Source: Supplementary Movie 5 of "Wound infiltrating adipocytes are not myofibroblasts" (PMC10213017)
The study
The authors label mature adipocytes (fat cells) or fibroblasts genetically in mice and follow them after skin injury, in cultured pieces of whole skin and in wounded animals, to test what adipocytes do and whether they change identity.

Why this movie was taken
It is one of a series of live recordings of skin explants, one for each day of culture from day 0 to day 5; this one is day 4. The explant is a 2 mm punch of back skin from a newborn AdipoqCre;R26mTmG mouse, used as a model of injured skin. Cells of the adiponectin (adipocyte) lineage carry membrane GFP (green); cells without Cre recombination carry membrane tdTomato (red). 3D multiphoton imaging, single panel. The printed clock, apparently h:min:s, runs from 0:00:00 to 12:51:12 over 40 frames, about 20 min apart if evenly spaced. The printed scale bar reads 70 µm in the first frame and 80 µm in the last, so the display scale changes.

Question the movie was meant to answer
What do adipocyte-lineage cells do in a day 4 skin explant over several hours, in shape and in position?

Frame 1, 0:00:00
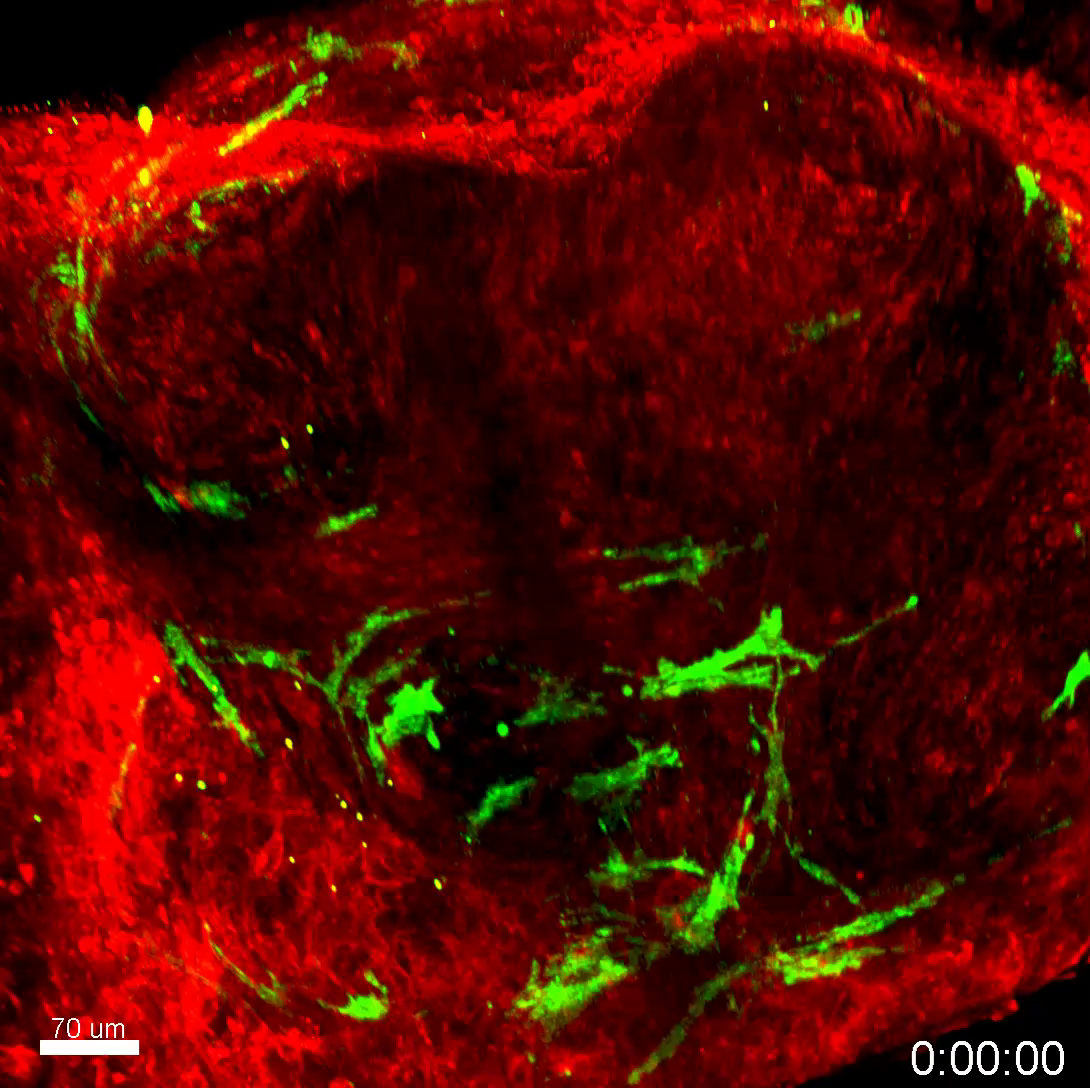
This is a piece of newborn back skin kept alive for four days after being punched out, so the whole explant behaves as injured tissue. In intact newborn mouse skin, dermal adipocytes form in the lower dermis; their lipid droplets are small and multiple within hours of birth and become one large droplet over the next day or two (PMC3608551). They store lipid, signal to their neighbours and normally stay put. Here Adipoq-driven Cre has permanently switched adipocyte-lineage cells from membrane tdTomato to membrane GFP. GFP therefore reports ancestry, not whether a cell still makes adiponectin or holds fat. The tdTomato tissue is everything else, probably mostly fibroblasts with vessels, immune cells and epithelium.

At the start, the GFP cells already look unlike the packed, rounded cells, about 15 µm across, of this series' day 0 recording. Most are spindle-shaped, branched or flattened, some reaching about 100 µm, with thin processes extending toward neighbours, and I see no clear rounded cell with a dark lipid core. They lie scattered rather than packed as fat, and some curve along the border of a rounded tissue domain, perhaps guided by matrix or squeezed by it. The shape could mean dedifferentiation, which other wound studies report (PMC10920283), or an injury-induced motile state that keeps adipocyte identity; membrane GFP cannot tell them apart. The recording will test whether these cells migrate, remodel their processes or stay anchored.

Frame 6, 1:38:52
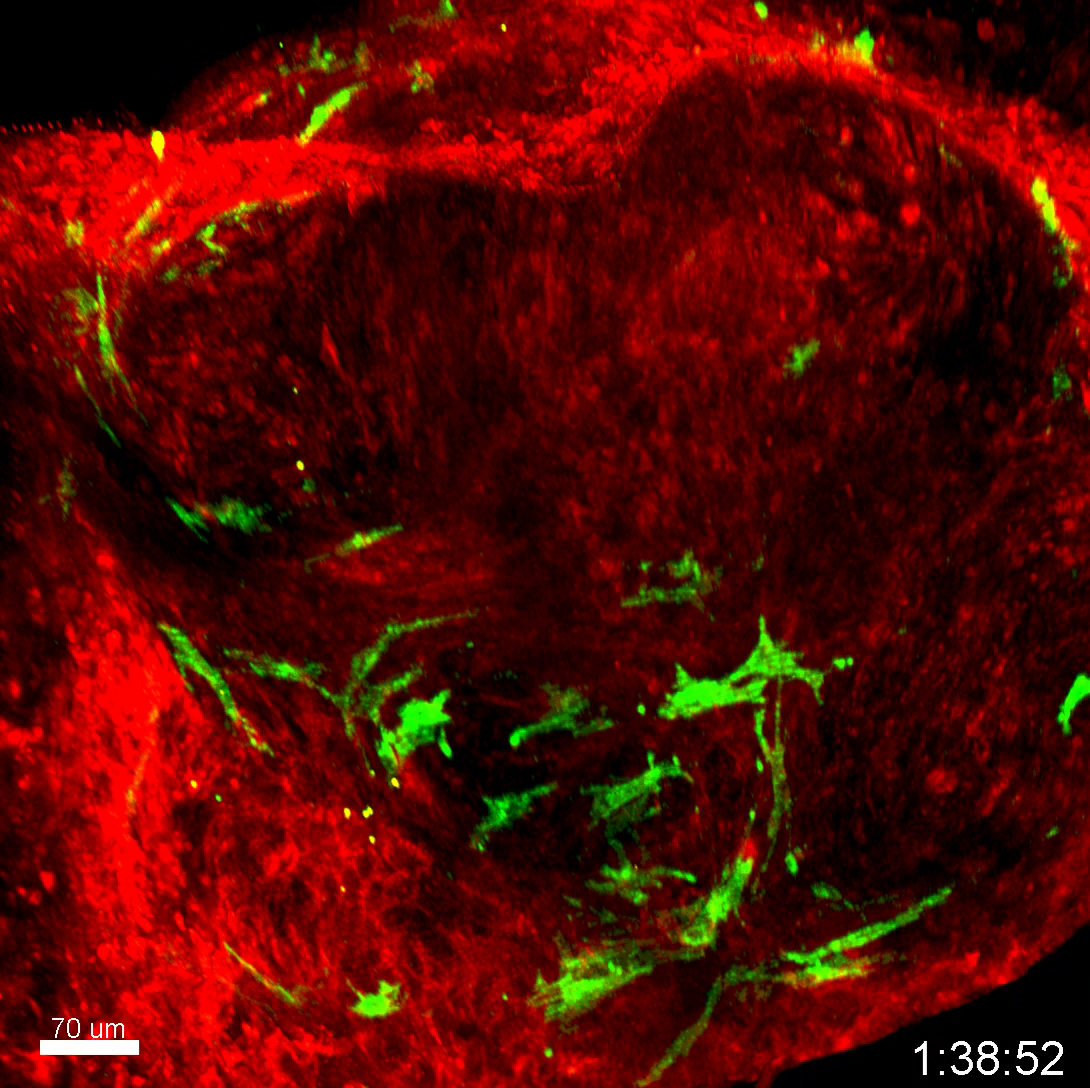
The adipocyte-lineage cells are actively reshaping themselves but hardly travelling. Their bodies keep the same neighbours over about 100 minutes. The shift they share with the surrounding tdTomato tissue is not migration: the whole explant draws in by about 2% along both axes, probably contraction or settling of the tissue, on top of drift.

Their processes change much faster. The large branched cell holds a thin arm of roughly 80 µm for about 20 minutes, then its knobbed tip jumps back by about 40 µm within the next 20, near 2 µm/min, leaving bead-like remnants along the former arm. A slender branch below it thins and breaks up more gradually, and a dim lone cell far from the central group shortens into a compact body within 20 minutes. Meanwhile, a cell amid the central group extends an arm, and a spindle cell near the rounded domain grows a faint tail.

This looks like fibroblast-like probing: actin probably drives extension, while actomyosin contraction and lost adhesion permit withdrawal. Beading could also reflect breakage or local stress, or an arm leaving the imaged depth. No net direction is evident yet.

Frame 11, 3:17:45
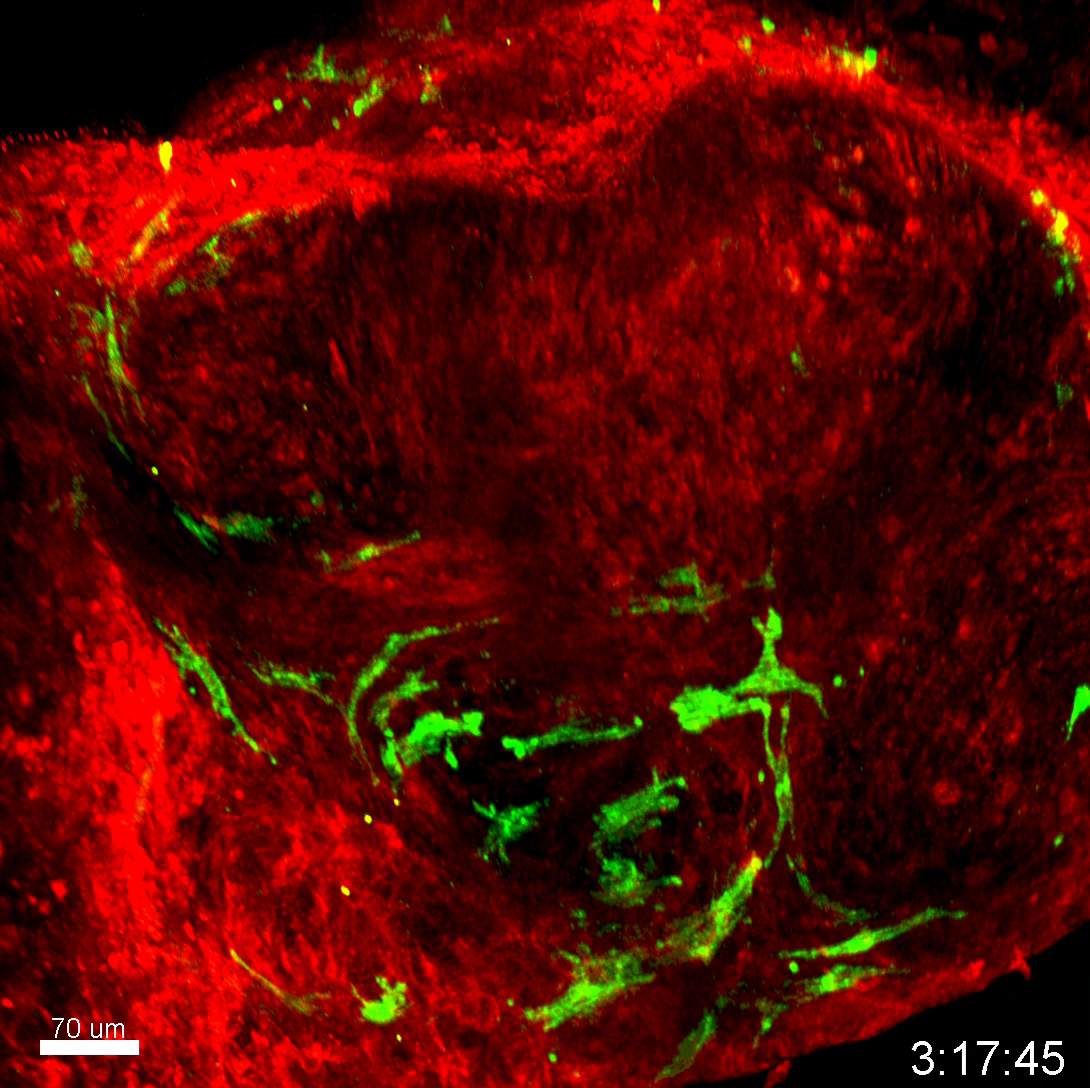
The adipocyte-lineage cells keep remodelling in place, and some now become polarised. In the central group, one cell stretches from about 70 to nearly 100 µm, almost all within the first 40 minutes, by sending out a thin process; it then holds that length while its broad side veil is drawn in, ending as a spindle with a knob at each end. So it extends first and slims afterwards. The compact, bright cell beside it pushes out a blunt arm in the same direction. Both point toward the large branched cell, but their bodies hardly move beyond the shared tissue shift, so this is elongation without clear migration. Probably actin drives the leading tip while adhesions hold the rear.

Other cells withdraw: a flat cell below pulls in its side processes and rounds up, the long strand near the explant edge shortens, and the dim lone cell far from the group almost disappears by shrinking or leaving the imaged depth.

Below the branched cell, a slender curved process now runs where only separate fragments lay, so at least some earlier beading need not mean breakage.

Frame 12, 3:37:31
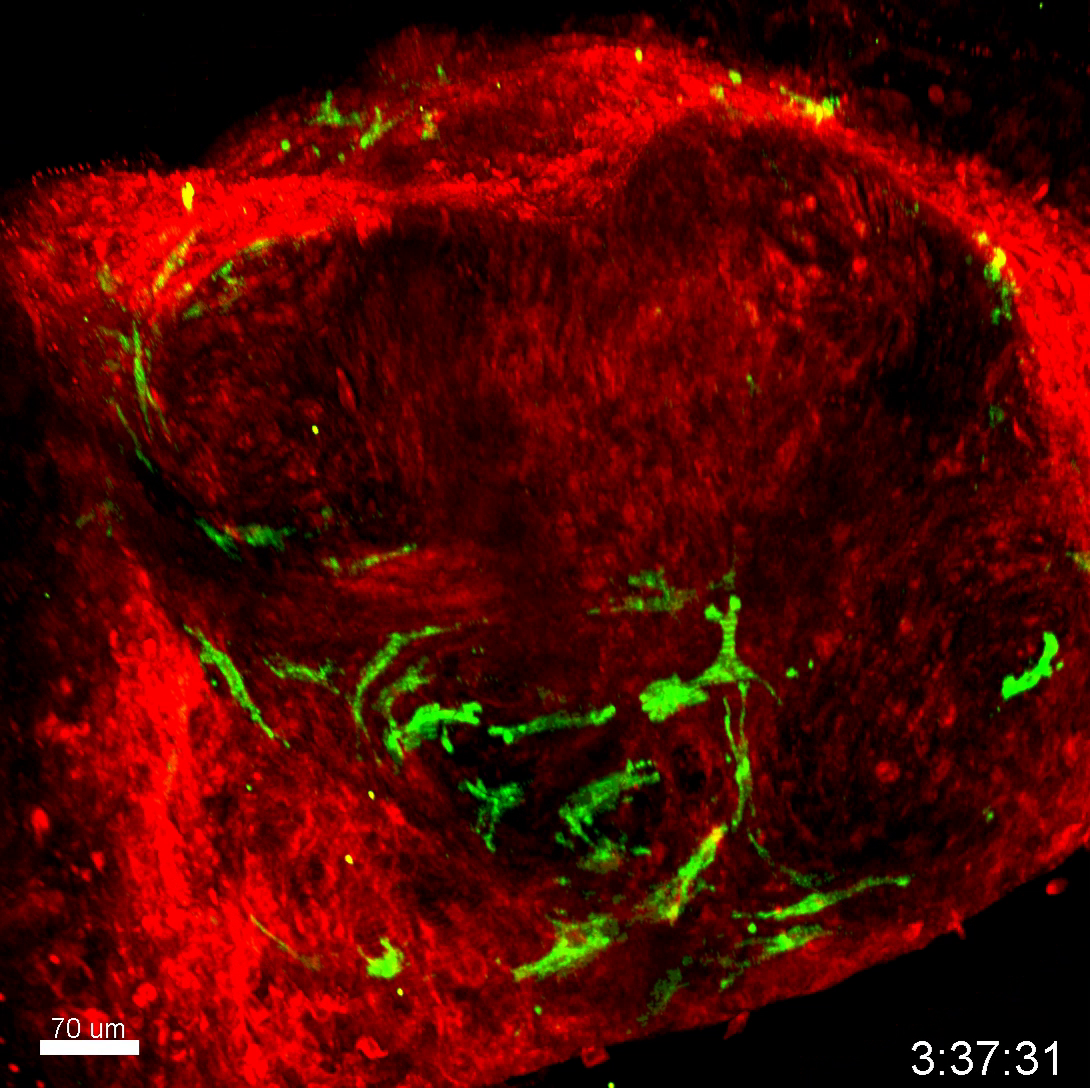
The adipocyte-lineage cells mostly hold their places over these 20 minutes and keep editing their outlines. The whole explant looks about 10% smaller, but it shrinks equally along both axes with cell spacing preserved, so I read this as the change in display scale rather than tissue contraction.

Once that is allowed for, the large branched cell has thinned its short side arm and now carries a small knob beside the tip of its upward arm, as if it is shifting membrane and adhesion between branches. The flat cell below the central spindle narrows into a more bent, branched form, and its smaller neighbour has a clearer downward leg. The spindle and the compact cell beside it keep their aligned shapes, so that polarity persists without yet producing travel.

GFP cells along the dense tdTomato rim stay with it, probably held by matrix. The elongated cell near the explant's side was previously cut off by the field edge, so its apparent growth is mostly exposure.

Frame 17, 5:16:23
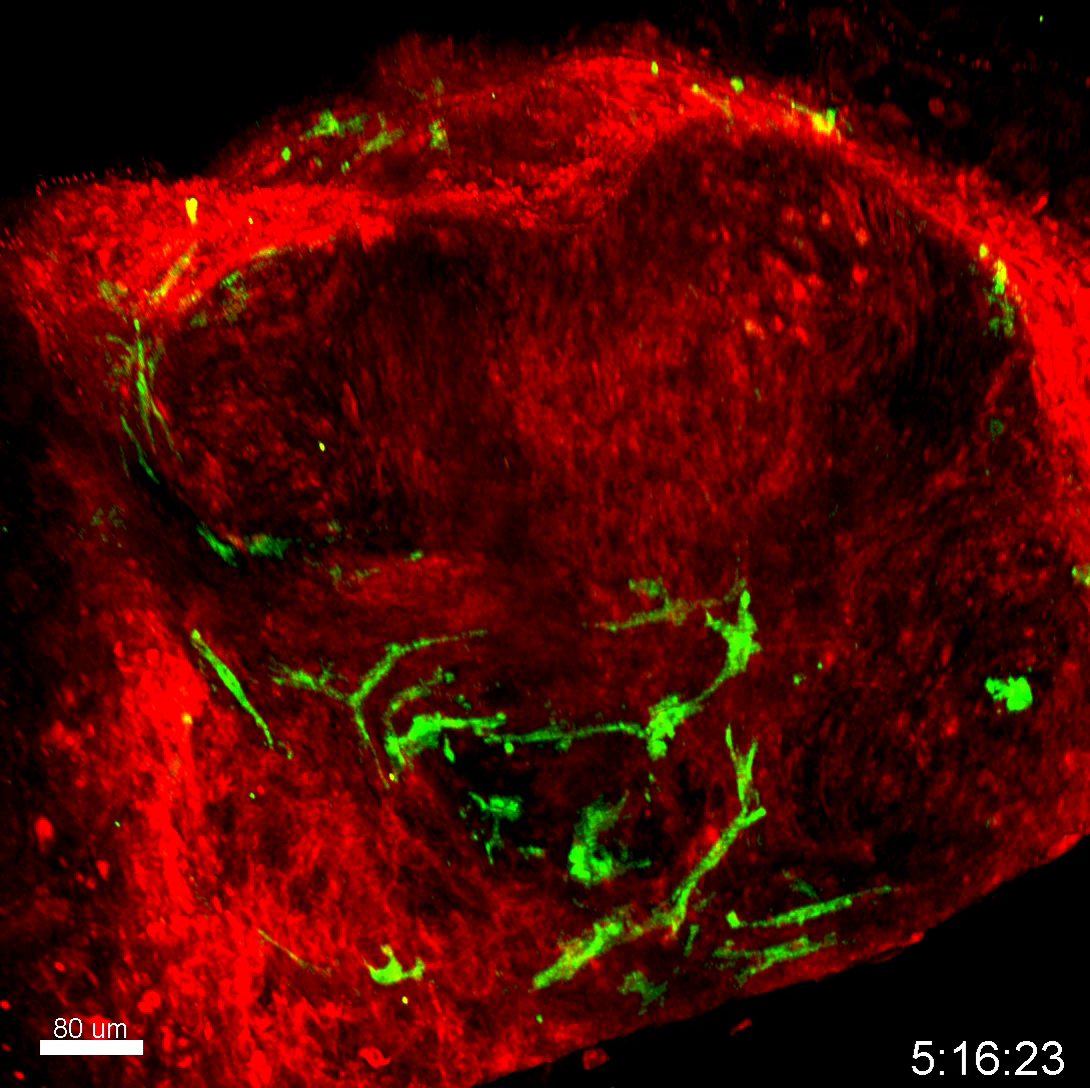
The adipocyte-lineage cells are stretching and meeting end to end, so scattered cells begin to look like a network, though most bodies keep their places. The central spindle extends its tip across a gap and meets the bright lump of the large branched cell, as its earlier polarity suggested. That branched cell gathers membrane into its upper arm while its link to the lump thins to a cord, so these may be two cells. Below them, a stout cell slims and lengthens by about 40%, its tip reaching the slender cell, which has let go of the branched cell above, withdrawn its long lower tail and become a short fork. This looks like protrusion along a matrix track; whether the contacts are true adhesion or overlap in depth is unresolved.

Other cells contract. The isolated elongated cell near the explant's side first stretches to almost 80 µm, then pulls its far end in over about 40 minutes and becomes compact. Its centre shifts by roughly 25–30 µm relative to the tissue, partly because the retracted end no longer counts, so shape change and a short step are hard to separate here. Near the explant edge, cells trim side processes into parallel spindles, probably aligned by matrix tension.

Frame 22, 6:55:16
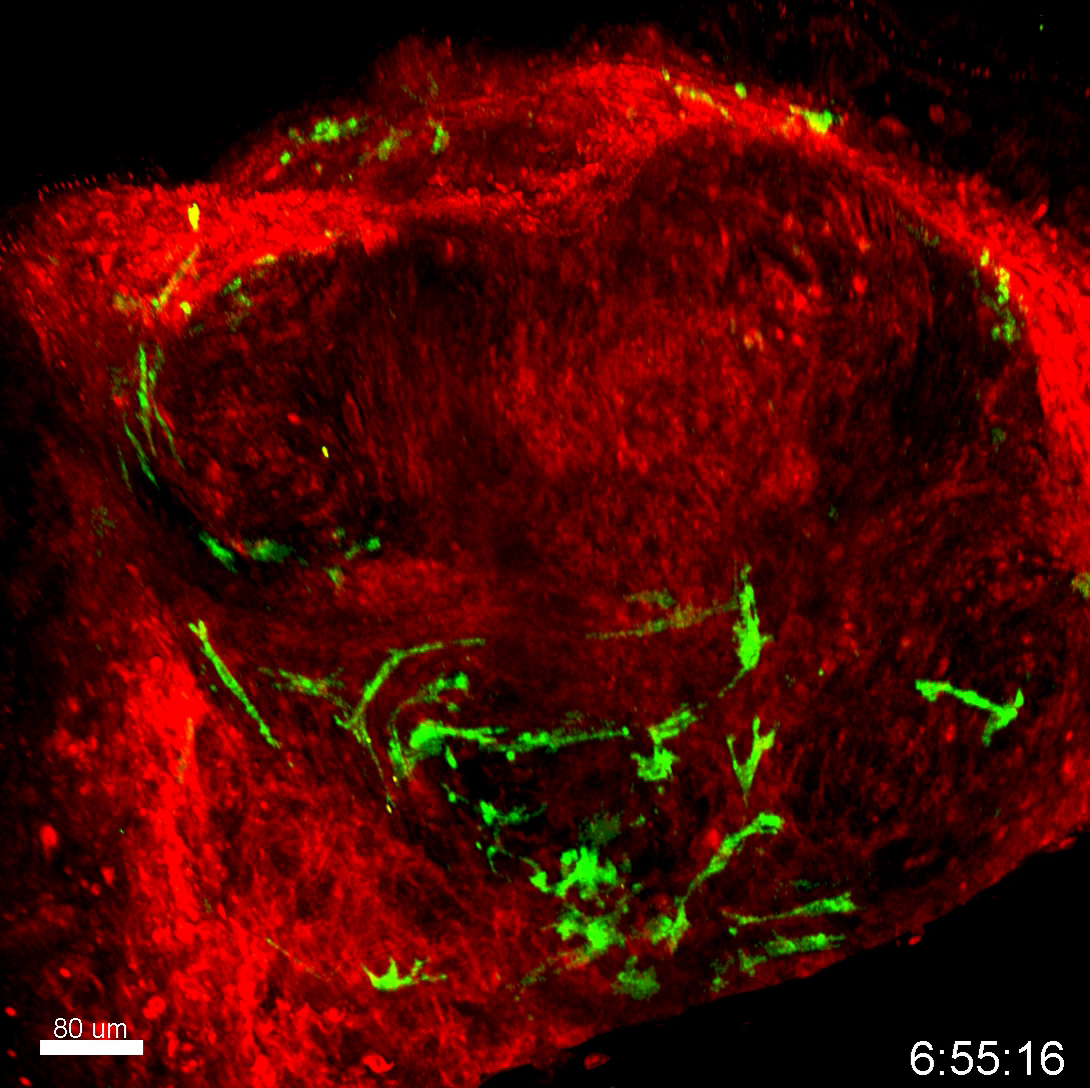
The adipocyte-lineage cells are undoing several contacts and redirecting their protrusions, so the apparent network was transient. The isolated cell shows the cycle best: it stays compact for about 20 minutes, then extends an arm whose tip advances by about 65 µm in the next hour, while its body remains in place. That averages about 1 µm/min, with more than half of it in one 20-minute interval at nearly 2 µm/min, plausible for actin-driven protrusion with the rear still adhered. In the last 20 minutes the tip slips back by nearly 10 µm.

The cord joining the two branched bodies thins until only faint beads bridge them, supporting the earlier suspicion that they were two cells. The central spindle's tip no longer clearly touches the lower body, and the forked cell's base tapers away from its stout neighbour.

Nearer the explant edge, a thick spindle pulls in its long end and gathers into a lobed body, while the flat cell above loses its upper veil and its bulk shifts toward it by only about 10–15 µm. The pair now crowd together, mostly through retraction and rounding, though movement in depth could contribute.

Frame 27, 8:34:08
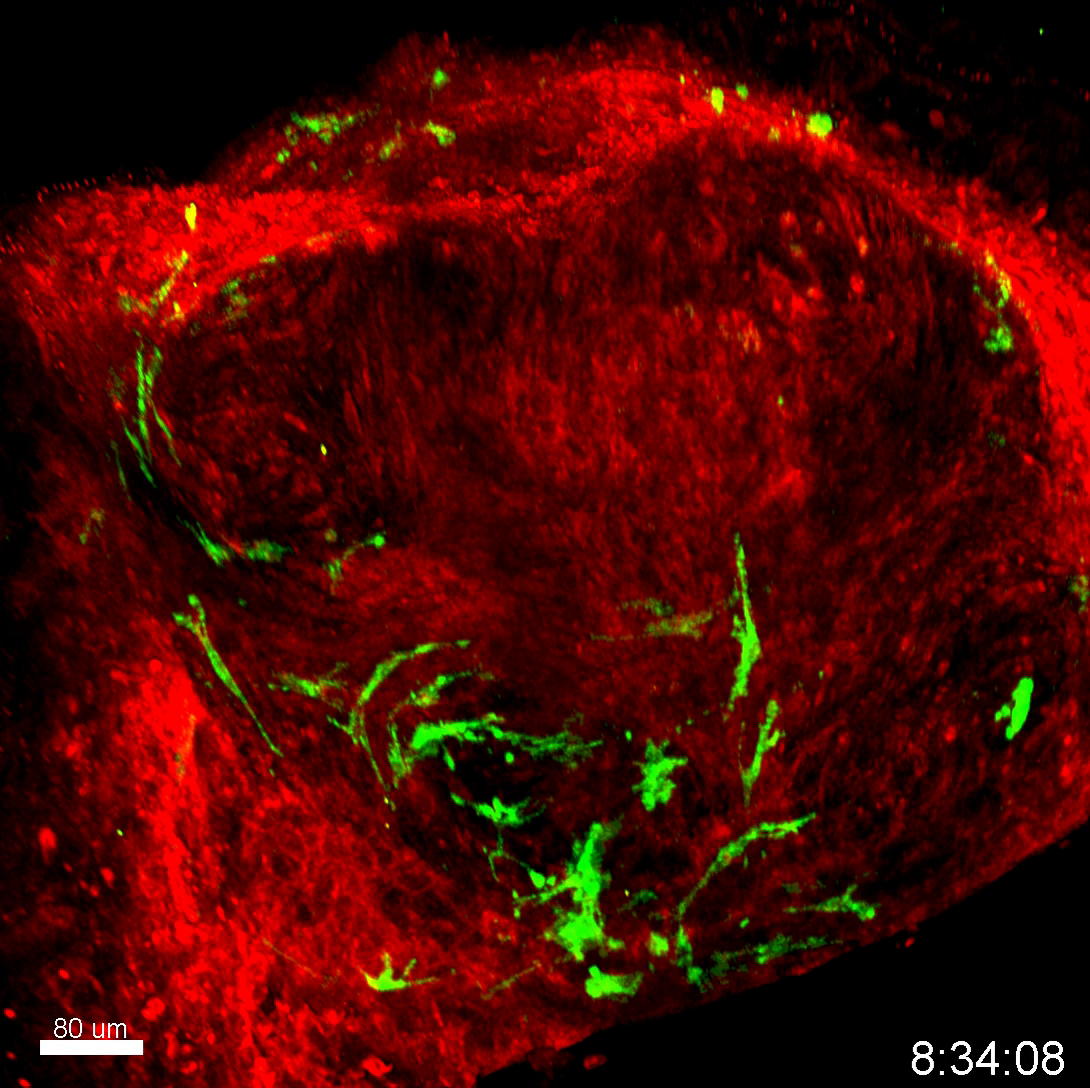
The adipocyte-lineage cells keep cycling between extension and withdrawal, and withdrawal can be the faster phase. The isolated cell pulls in its roughly 65 µm arm within 20 minutes, its leading end retreating by at least 50 µm. That is 2.5 µm/min or more, against an average near 1 µm/min and a best interval near 2 µm/min when it extended. It then sprouts short lobes in several directions and finally elongates across its former axis, with its body nearly in place. That fits the arm tip losing adhesion and actomyosin hauling it back, so the extension was a probe rather than a step.

Its neighbours differ. The large branched cell straightens into a spindle, its upper tip advancing by about 25 µm, while the stout cell thins and lengthens, probably along matrix fibres. The central spindle frays and retreats as the lobed body it had approached withdraws its own arm and becomes spiky, widening the gap between them.

Nearer the edge, the crowded pair now forms one continuous column with a new upward arm; overlap is likelier than fusion. One edge spindle draws in its rear while its front branches, suggesting a short local advance.

